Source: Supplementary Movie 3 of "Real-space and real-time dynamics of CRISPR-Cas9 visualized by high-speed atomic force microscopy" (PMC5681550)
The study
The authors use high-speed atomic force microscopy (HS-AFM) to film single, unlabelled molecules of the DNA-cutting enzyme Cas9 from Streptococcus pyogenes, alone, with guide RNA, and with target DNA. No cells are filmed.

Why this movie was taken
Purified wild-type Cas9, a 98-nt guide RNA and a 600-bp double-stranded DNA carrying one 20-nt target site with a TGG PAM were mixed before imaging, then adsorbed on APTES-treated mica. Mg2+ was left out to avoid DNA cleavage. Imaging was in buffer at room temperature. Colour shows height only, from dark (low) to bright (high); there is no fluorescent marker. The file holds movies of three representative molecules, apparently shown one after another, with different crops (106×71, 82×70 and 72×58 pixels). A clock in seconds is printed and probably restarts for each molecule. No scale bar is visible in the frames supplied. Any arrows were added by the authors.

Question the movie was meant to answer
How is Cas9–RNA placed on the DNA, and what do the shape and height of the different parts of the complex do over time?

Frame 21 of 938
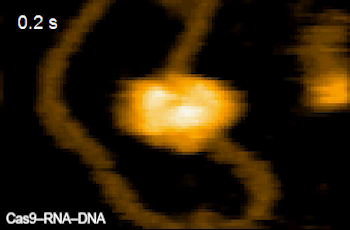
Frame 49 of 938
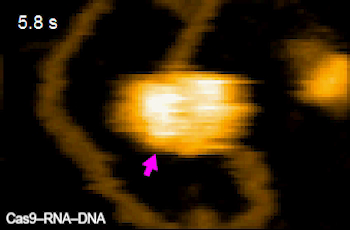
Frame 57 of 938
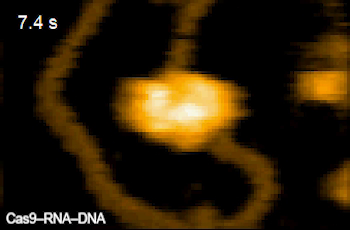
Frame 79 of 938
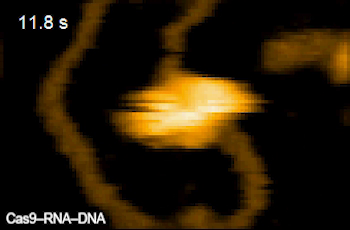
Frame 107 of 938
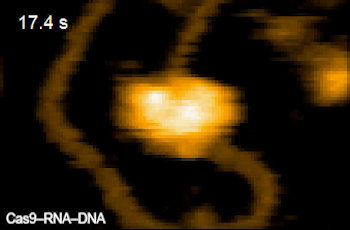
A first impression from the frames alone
The first two complexes appear to superimpose after an in-plane turn of roughly 135°, and the third matches apart from one arm, so all three may show the same face with the same polarity on the DNA. Seen: in each complex the dip opens toward one DNA exit. The tallest, mobile peak sits across the dip from that opening, nearer the other exit. One neighbouring peak joins it by a ridge and the other stands apart. Turning the second complex by about 135° by eye brings its two arms, its separate peak and its ragged flank near their counterparts in the first. The handedness also agrees. The notes report three peaks each time but never align them. Inference: Cas9 lies on mica in one preferred orientation, so peaks can be matched between molecules and perhaps assigned to domains and to the PAM side. This is a by-eye alignment of three molecules that the authors chose.

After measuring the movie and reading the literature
Cas9 molecules on mica show the same face
When averaged images of single Cas9–RNA–DNA complexes are turned in the plane, the bumps and both DNA exits line up without mirroring in 7 of the 8 displayed molecules, so these chosen molecules seem to show one face, as the authors' labels and a later modelling paper already implied.

Two tests that would settle this could not be made: scoring against simulated images of Cas9 structures in every orientation, and unselected molecules. A third was made and failed: from the bumps alone, hand is undecided for molecule 1.

A Cas9–RNA–DNA complex is lopsided. If it can land either way up, molecules should appear in both hands; if one face sticks, images should be in-plane turns of each other. The first reader judged the second by eye.

I averaged each molecule and searched all rotations, mirrored and not. Molecule 2 fits molecule 1 at 125° clockwise, close to the reader's 135°; molecule 3 fits too, and the three angles nearly close. But mirrored fits are slightly better for 2 of the 3 pairs, and a molecule against its own mirror scores 0.78–0.96. The ragged flank tends to face image right, as scanning would give, and is no landmark.

The DNA is the better witness. Exits lay outside the fitted texture, yet land within 8°, 18° and 22° unmirrored, against 48–70° mirrored. A random turn does as well in 4–12% of cases, and the pairs share molecules. In Movies 4 and 5, 4 of 5 molecules also align unmirrored. Over all, 15 of 16 scored pairs put the exits within 23°; 4a–5c does not, and texture prefers the mirror in 3 of 16. The second GFP molecule is ambiguous, so I count 7 of 8 molecules.

Polarity could be tested. In the first GFP complex the dip-side arm ends after about 58 nm, matching the 200-bp PAM arm. In 3 of 3 cleaving complexes the matching arm is the one released, usually the PAM side according to the paper. Only one of the three was labelled before its release was seen.

So the same-face, same-polarity reading holds for most displayed molecules. Why they lie so, and how common it is, were not tested here; domain names are the authors'.

It is not new. Fig. 2f labels PI, HNH, RuvC and REC in molecule 1 and puts PI at the dip-side exit. The authors use the same regions in six molecules and a GFP tag to check orientation. PMC10717842 predicts one favoured placement on APTES-mica and compares it with an image from this paper; simulated AFM had matched domains earlier. I found no mirror-tested alignment between molecules in print, but the search was limited.

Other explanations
1. Molecule 1 lies mirror-face up. For: texture slightly prefers it (0.756 vs 0.743; 0.875 vs 0.819). Against: exits then miss by 48° and 70°. About 8%.
2. A generic three-bump blob that fits anything. For: self-mirror scores 0.78–0.96. Against: exits agree in 15 of 16 pairs and the released side in 3 of 3; but pairs share molecules. About 10%.
3. Scan or tip-shape artefact. For: rough right flank. Against: the pattern turns together with the DNA exits by 125° in the same scan frame. Under 5%.
4. Selection of clear, similar molecules by the authors: not excluded, compatible with the best explanation, and the reason no population claim is made.

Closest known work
Nearest: PMC10717842 (opened). Predicts by electrostatics a favoured placement of Cas9–RNA–DNA on APTES-mica, RNA-bearing flat face down, DNA gates roughly parallel to the surface, and compares it with an image from this paper. Same conclusion; it uses one snapshot and does not compare molecules or hands. What is left as new is only the mirror-tested, molecule-to-molecule check.
PMC7710046 (opened): simulated AFM of Cas9 against an image from this paper to label domains and orientation to DNA, correlation above 0.9.
PMC5681550 (source, opened): domain and exit labels, no cross-molecule alignment.
PMC8959186 (opened for Cas9 only): only cites the source paper.
PMC13622844 (opened in part): HS-AFM with simulated AFM on other Cas9 enzymes.

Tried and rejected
Whole-outline correlation: dominated by the oval footprint, near-equal maxima about 180° apart. Texture above 4.5 nm: 1–2 prefers the mirror (0.737 vs 0.708), 1–3 too (0.850 vs 0.833), 2–3 does not (0.840 vs 0.770); overlap rule failed for many angles with molecule 3, so dome-subtracted fits were used. Ragged flank as landmark: rejected. First 5c average had the wrong scale; card says 48 nm, redone in a check. 4b not counted as a repeat: 4a prefers its mirror (0.754 vs 0.694). 4a–5c disagrees. Small differences between checks (e.g. 3->1 mirrored 0.882 vs 0.875) come from the shift window.

